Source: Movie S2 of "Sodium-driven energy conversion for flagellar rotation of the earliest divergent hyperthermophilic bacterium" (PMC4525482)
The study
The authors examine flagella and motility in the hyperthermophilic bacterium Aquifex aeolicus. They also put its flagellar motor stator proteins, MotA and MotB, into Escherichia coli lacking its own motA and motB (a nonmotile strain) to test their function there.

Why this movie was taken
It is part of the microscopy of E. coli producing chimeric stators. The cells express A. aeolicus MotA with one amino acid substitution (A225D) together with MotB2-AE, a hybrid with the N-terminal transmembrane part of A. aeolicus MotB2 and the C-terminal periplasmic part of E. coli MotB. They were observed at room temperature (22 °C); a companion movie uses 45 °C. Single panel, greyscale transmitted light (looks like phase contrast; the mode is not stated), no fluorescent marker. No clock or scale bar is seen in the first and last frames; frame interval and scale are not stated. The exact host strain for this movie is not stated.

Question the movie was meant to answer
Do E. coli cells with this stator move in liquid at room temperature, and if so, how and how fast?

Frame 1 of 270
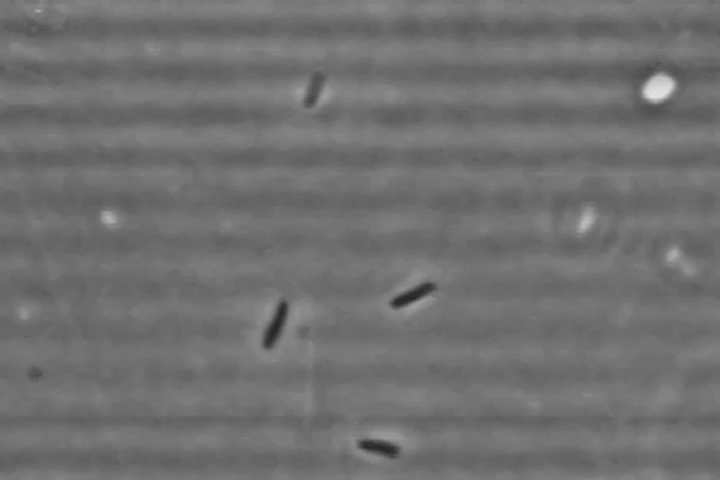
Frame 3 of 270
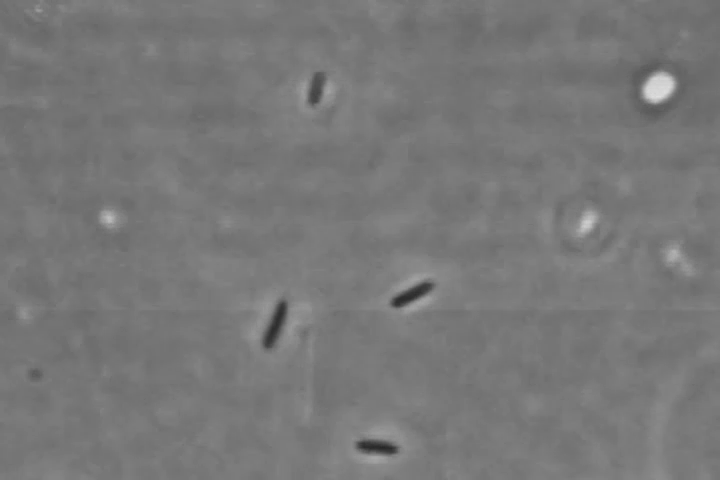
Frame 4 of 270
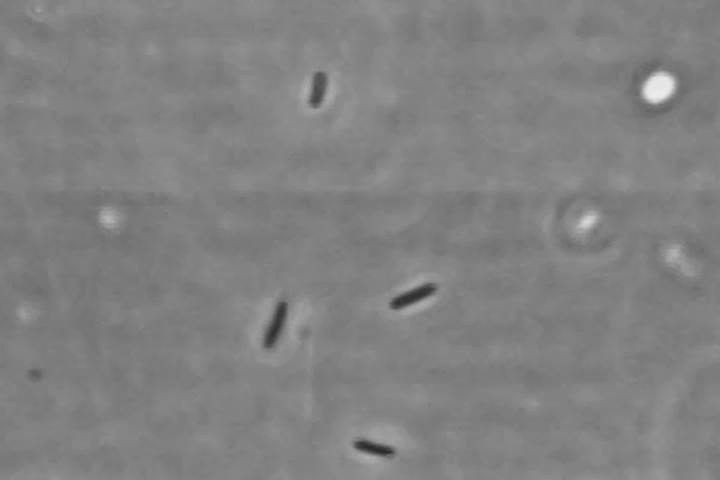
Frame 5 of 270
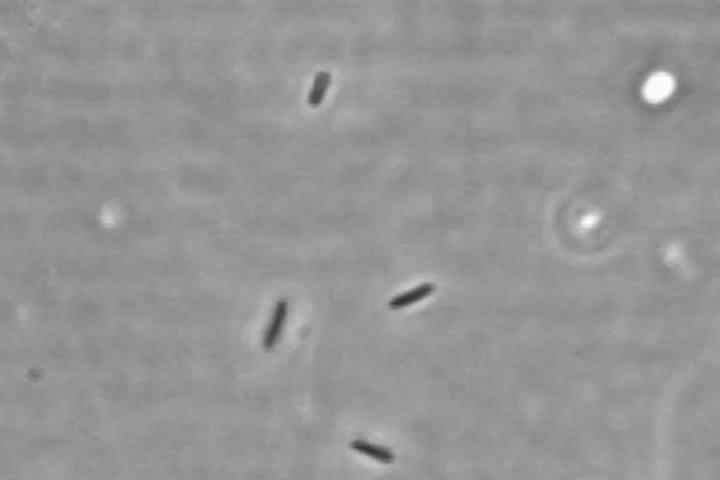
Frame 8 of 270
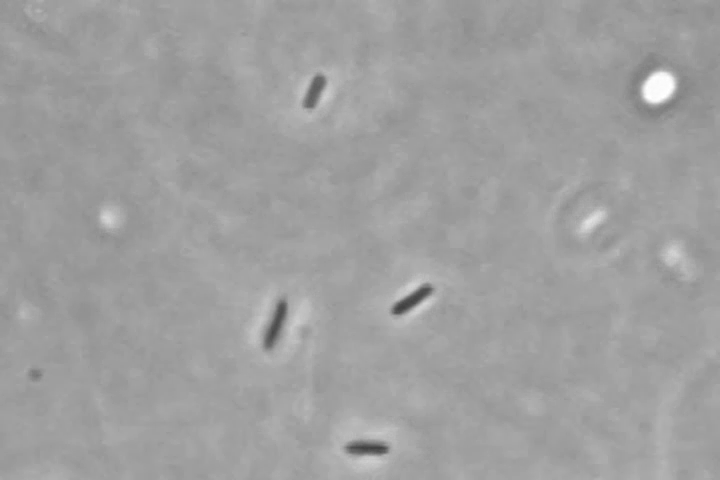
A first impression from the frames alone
The swimmer gains very little distance per body wobble, which suggests poor thrust coupling as well as low torque. Seen: the path is about 7 body lengths with more than 40 wobbles, so the cell advances roughly 0.15-0.17 body length per wobble. This ratio needs neither frame rate nor scale. Known: wild-type E. coli swims at about 20-30 µm/s with body roll of order 20 Hz, so it advances roughly 1 µm, or several tenths of a body length, per roll. At low Reynolds number with fixed flagellar geometry, lower torque should reduce speed and roll together and leave this ratio nearly unchanged. Inference: the deficit is therefore not only weak stator torque. Too few turning filaments, a loose or off-axis bundle, a short filament or wall drag could all waste rotation. If sampling hides a faster roll, the true advance per roll is smaller still.

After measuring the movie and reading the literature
Slow swimmer advances little per body turn
Two E. coli cells driven by borrowed motor parts each moved only about one seventh of a body length per body wobble, but with no normal cells filmed alongside, this cannot show that anything beyond weak or few motors is wrong.

What cannot be tested comes first: the files hold no native-stator E. coli, scale bar, known height or visible filaments. The cause of low advance per turn is therefore not shown.

The measurement itself stands. The one clear swimmer in Movie S2 covers 311-314 px, about seven body lengths, while its long axis swings 46-47 times by about 15 degrees either side: 0.15 body length per wobble (bootstrap 0.12-0.18). None of three neighbouring rods shares that rhythm. Sideways motion is in phase with the swing and apparent length a quarter cycle off, as for a body precessing in three dimensions, so I take one wobble as one roll.

It repeats in the one other usable movie. A shorter cell at 45 C (Movie S3) gains 0.16-0.17 body length per wobble while both wobbling and moving nearly twice as fast. That makes 2 of 2 steady swimmers tracked, one per temperature. Between half-movies, distance per wobble stays at 5.4-7.2 px while speed varies 2.4-fold. But within the S2 cell the link is weak: 45-frame windows range from 4.7 to 8.7 px and short blocks hardly correlate. 

A faster roll hidden by sampling is unlikely but open. Equally blended video fields at 24.5 Hz would look far more smeared than seen. Yet angle splits within frames exceed the 5.5 Hz prediction, and single-field sampling is not excluded. The frame rate is inferred from tethered cells, of which one of three matches the paper's mean.

Is the ratio low? Wild-type means quoted in PMC12173490 imply about 0.42 of a 3 um body per roll, 2.5 times more; that paper's base model gives 0.17. 

The reader's claim that weak torque cannot be the whole story is only partly supported. At fixed geometry torque should leave the ratio alone, but simulated low torque prevents a tight bundle and so changes geometry. The paper's tethered data suggest few working motors: those that turn do so nearly as fast as native ones, but about half as many turn. Robustness of swimming to flagellar number counts against that. Tight clockwise arcs suggest a nearby wall.

The source reports slow, weakly directed swimming (Fig. S3; text), not wobble or distance per turn in what I read. PMC6126814 already defines this ratio and lowers it by hook mutation. What is left as new is two uncontrolled cells with a chimeric stator. High-speed imaging of labelled filaments in chimeric and native-stator cells at equal height would decide.

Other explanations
1. Low torque alone, with an incomplete bundle as its result: about 20%. For: simulation. Against: tethered motors turn nearly as fast as native ones.
2. No real deficit, only spread of strain, size, height and scale: about 20%. For: no native control, host strain not stated, one cell per movie, PMC12173490 base model at 0.17 body length, two-fold strain differences in distance per filament turn. Against: both cells are about 2.5 times below the quoted wild-type mean.
3. Aliasing, true roll faster (24.5 or 35.5 Hz): about 12%. For: fitted angle splits within frames have median 16 deg, against 6 deg predicted at 5.5 Hz and about 20 at 24.5 Hz without field averaging, and 4 deg in the stuck rod; single-field sampling is not excluded by blur. Against: equally blended fields at 24.5 Hz predict single-rod fits of 0.75-0.83, observed 0.95-0.98; splits do not follow wobble phase; wobble slows as speed falls between halves, a weak trend within S2. If aliased, true advance per roll is smaller still.
4. Rocking by flow, Brownian motion or tracking error: about 3%. Neighbours lack the peak and phases fit precession.

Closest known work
PMC6126814 (opened, passages): nearest. Defines processivity P = v/Omega, distance per body revolution, and shows it falls in Salmonella hook-length mutants through bundle instability. Same ratio and logic; differs in organism, cause (hook, not stator) and scale (about 10^4 cells in bulk). Left as new: only the ratio in two chimeric-stator E. coli cells, without control.
PMC12173490 (opened, passages): simulated E. coli; low torque fails to form a tight bundle; quotes wild-type 29 um/s and 23 Hz. 
PMC7522084 (opened, passages): speed per FILAMENT revolution differs with helix shape (0.156 against 0.083-0.097 um). 
PMC3917375 (opened, passages): trapped E. coli body roll about 10 Hz; swimming robust to flagellar number. 
PMC11539103 (opened, passages): speed against filament number; no roll ratio found in the passages.
PMC6356978 (abstract only): two separated flagella lower body rotation and raise speed.
Darnton et al. 2007 not in the open collection; its numbers come from PMC12173490.

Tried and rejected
Rejected: wobble as noise or flow (neighbours lack it); path inflated by jitter (axis-projected 305 px against path 314 px). Body width as a blur test: overlays of 0-28 deg change width by only 0.4 px, uninformative. Two-angle split fit: looked like 24.5 Hz, but the prediction ignored field averaging; re-simulated equal blending at 24.5 Hz does not fit, yet the excess split is unexplained. Field-order spectra peak at 5.5 or 24.5 Hz depending on the order assumed: circular, not used. Path, heading and S3 projection in a check are wrong (position used for velocity); replaced by a check. A steady advance per wobble within the S2 cell was looked for and not found.

